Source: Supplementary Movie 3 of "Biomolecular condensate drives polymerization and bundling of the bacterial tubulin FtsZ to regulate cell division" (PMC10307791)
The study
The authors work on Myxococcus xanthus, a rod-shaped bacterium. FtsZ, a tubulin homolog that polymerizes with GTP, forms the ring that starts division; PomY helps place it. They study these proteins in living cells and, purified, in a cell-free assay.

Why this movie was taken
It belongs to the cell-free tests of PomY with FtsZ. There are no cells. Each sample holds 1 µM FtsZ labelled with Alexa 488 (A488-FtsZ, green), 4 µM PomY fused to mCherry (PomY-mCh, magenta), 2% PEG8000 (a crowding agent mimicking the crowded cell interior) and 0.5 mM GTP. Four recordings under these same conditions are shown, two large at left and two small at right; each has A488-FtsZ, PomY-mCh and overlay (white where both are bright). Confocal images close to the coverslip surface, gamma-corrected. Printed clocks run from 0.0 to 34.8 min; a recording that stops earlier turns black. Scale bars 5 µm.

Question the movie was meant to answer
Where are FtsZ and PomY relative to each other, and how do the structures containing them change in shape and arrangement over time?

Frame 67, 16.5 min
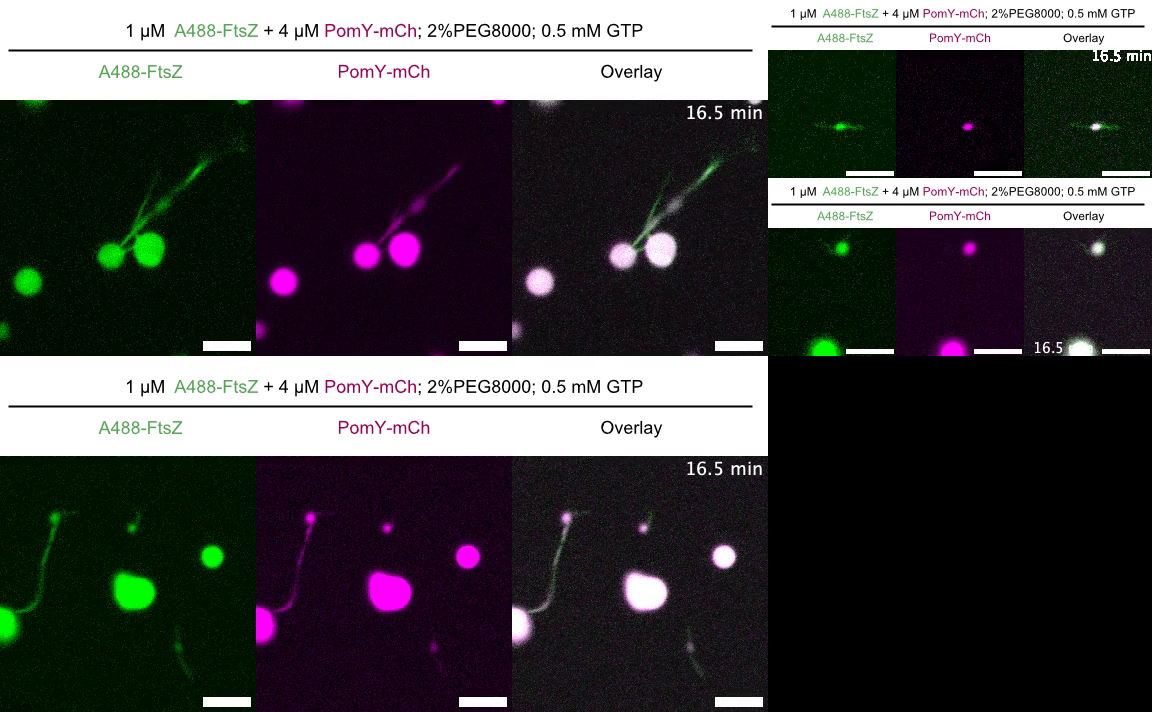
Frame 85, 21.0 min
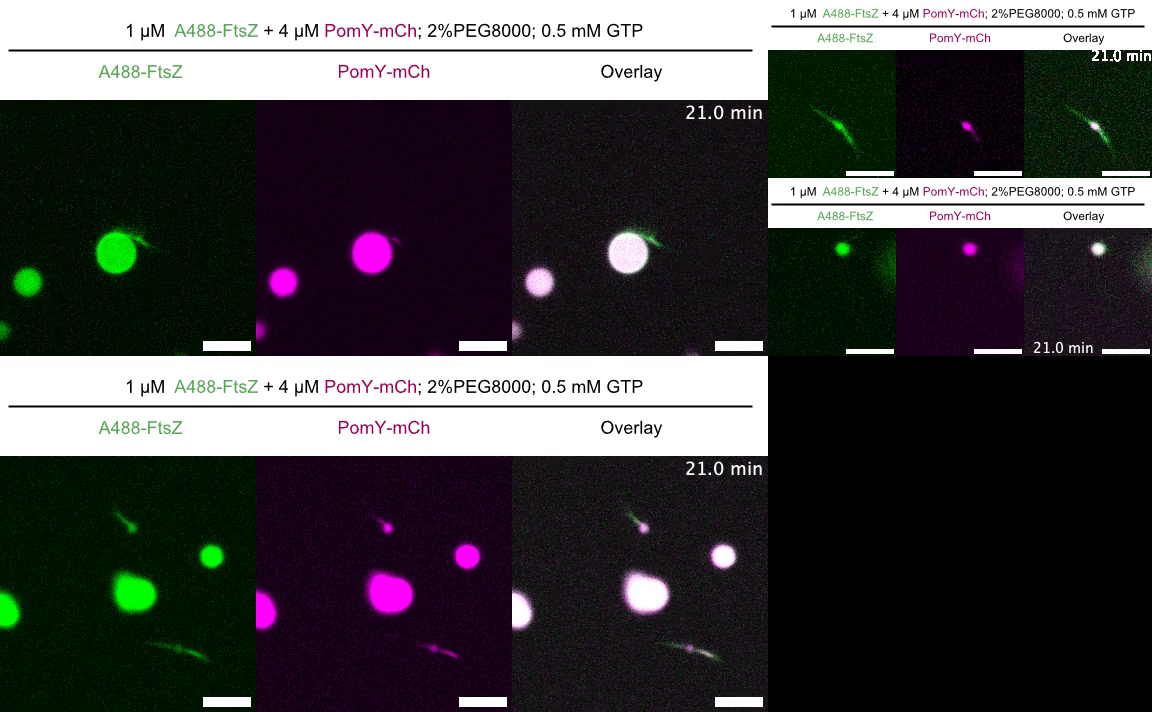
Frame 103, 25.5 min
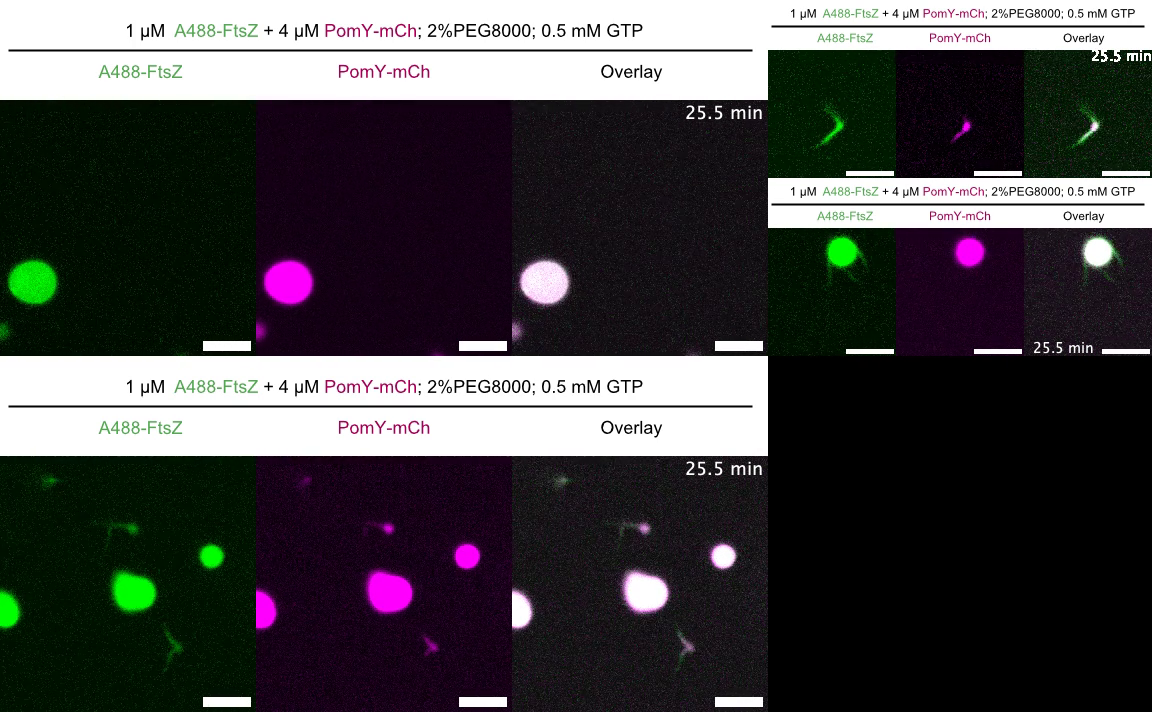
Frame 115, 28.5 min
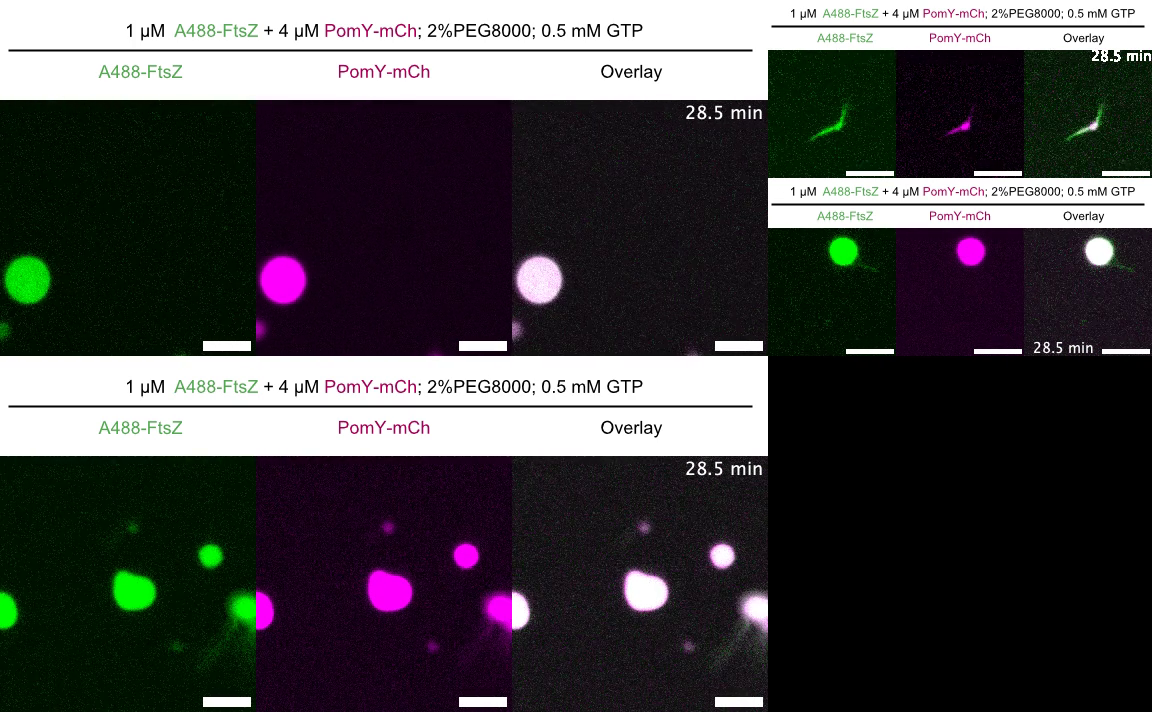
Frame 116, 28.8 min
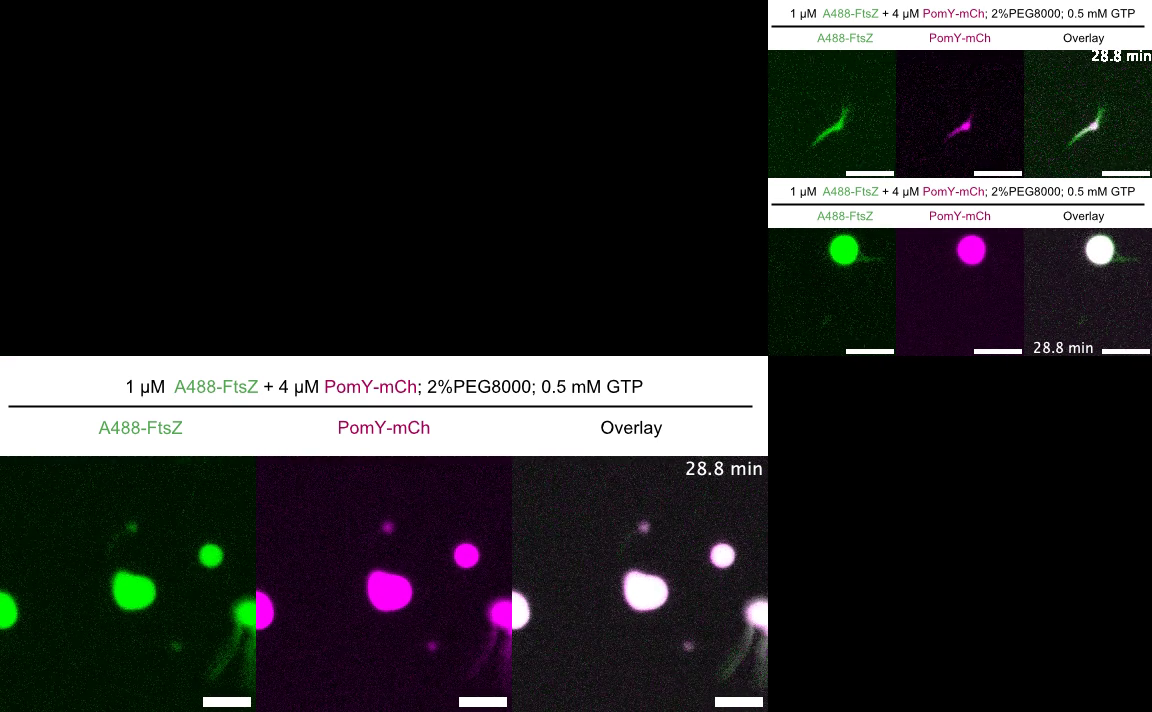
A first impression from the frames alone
A FtsZ-PomY bridge is followed at once by two resting condensates being drawn together and fusing. Seen: the two condensates hold a steady gap of about 6.4 µm until 22.0 min. A bundle containing both proteins spans them from 22.2 min. The gap then closes at roughly 4 to 5 µm per minute until they touch by 23.8 min, with the larger body doing most of the moving. The motion starts when the bridge appears, which makes chance drift unlikely. Inference: the bundle carries tension without any motor protein. The source could be PomY liquid wetting the fibre (capillary force), FtsZ filaments sliding to increase overlap or PomY contacts, or FtsZ shortening with GTP hydrolysis. A second pair (15.2 to 17.2 min) and a third in the lower large recording (31.0 to 34.8 min) behave similarly, so this is not a single case.

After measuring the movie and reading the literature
Droplets bridged by FtsZ strands draw together
In one test-tube movie without motor proteins, strands of the bacterial division protein FtsZ that spanned two PomY droplets shortened in five of six cases and the droplets reached contact in three, but in a second, more crowded movie bridged droplets stayed put, and what pulls is untested.

First, what speaks against a general claim. In Movie 4, with the same proteins, bridged droplets do not draw together: 1 of 359 bridged pair windows of 6 min shows an approach beyond 2 µm, against 3 of 344 unbridged. The tests that would settle cause (laser cut, force, slowly hydrolysed GTP analogue) cannot be run on these movies. So the finding is limited to the sparse recordings of Movie 3.

There it is real. FtsZ forms filaments with GTP and PomY, which gathers into liquid droplets, bundles them. In the upper large recording two droplets rest 6.15 µm apart, edge to edge. A bundle containing both proteins appears between them at 22.25 min, and the gap then closes at 4.4 µm per minute until the droplets touch and merge. The larger one moves 6.2 µm while a neighbour stays still. Unbridged droplets never approached by more than 0.61 µm in 1.5 min (0 of 57 windows beyond 2 µm), nor did PomY-only droplets in Movie 1 (0 of 722).

I counted six bridges in the two large recordings. Five shortened by about 2 µm or more, three pairs reached contact, two merged. The first reader's second case is confounded by a third droplet; the third touches but stays two-lobed. A fourth, not listed, shortens from 11.2 to 5.2 µm and becomes taut before its small droplet is dislodged, about three minutes later. A fifth leaves focus. The sixth, a thin tether, does not close.

What pulls is inferred. Bridge signal per length does not keep rising as the gap shrinks, and a loose fibre end beyond one droplet disappears, which fits a droplet wetting the fibre and drawing it in. But a gamma-corrected movie would show true doubling as only about 1.3-1.4-fold at gamma 0.4-0.5, one tracing rises 1.3-fold in the first step, and the rising PomY/FtsZ ratio also fits loss of FtsZ. Saturated droplets hide any uptake. I put capillary reeling at about one half.

The paper shows the second case as stills in Fig 8f and Supplementary Fig 14b, described as fusion and sedimenting bundles; the passages found do not mention tension or hauling. Capillary bundling by condensates (PMC13308056) and filament-linked droplets pulled together (PMC9454263) are known. What remains new is a modest one: bridged approach in a bacterial tubulin system, in one movie.

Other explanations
1. Filaments sliding to more overlap (about 15%). For: case 4 signal rises from 298-360 to 358-430; case 1 second tracing rises x1.3 at frames 90-91. Against: from frame 91 to 93 the gap shrinks 1.65-fold while signal is x0.93-0.96. Limit: gamma is unknown, and a true doubling would read only x1.32-1.41 at gamma 0.4-0.5 (arithmetic), so exclusion is moderate.
2. FtsZ shortening by GTP hydrolysis and subunit loss (about 15%). For: flat signal per length; rising PomY/FtsZ ratio (0.53 to 0.73) also fits FtsZ loss. Against: a free bundle in the small top-right recording is longer at 32 min than at 10 min by eye (Fig 8g), and Movie 4 bridges persist. My attempt to measure its length automatically failed.
3. Large body already mobile, or pulled by an unseen out-of-focus network; bridge a passenger (about 15%). For: fibres and bodies fall and swing in, case 2 is confounded, Movie 4 is negative. Against: case 1 moves along the bridge and stops at the partner.
4. Drift, splice or flow (<3%). 5. Free diffusion (<3%).

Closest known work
Nearest in behaviour: PMC9454263 (opened): amphiphile filaments connect floating droplets and attract them by elastocapillary wrapping. Same: filament contact, then droplet moves to its partner. Differs: synthetic, air-water interface.
Nearest in biology: PMC13308056 (opened; 2026 preprint): BuGZ and TPX2 condensates bundle microtubules by capillary forces measured by AFM; it cites the source paper. Differs: filaments are bundled; droplet hauling not seen in the passages read.
PMC10367440 (opened): MAP65/PRC1 condensates and microtubule asters; fusion described after thermal contact.
Not opened, abstract only: PMC9271091 (Sox2-DNA co-condensation pulls with up to 7 pN), PMC9106579 (filament-organelle adhesion), PMC9974302 (FtsZ condensates versus polymers). Spider-silk in-drop spooling is a recalled lead; search 33 did not retrieve it.
Left as new: bridged approach in an FtsZ-PomY system, 5 of 6 bridges in one movie.

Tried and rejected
Skeleton-based bridge length picked up halos; replaced by geodesic tracing. Low-threshold tracking merged bundle and body; replaced. Drift, spliced frames and flow rejected. Body brightness as a read-out of uptake rejected: saturated. Automatic free-bundle length failed because it caught the scale bar and panel edges. The Movie 4 bridge criterion was plotted for two frames: many links are real chains, but dense clusters are over-counted and some clear long bridges are missed.

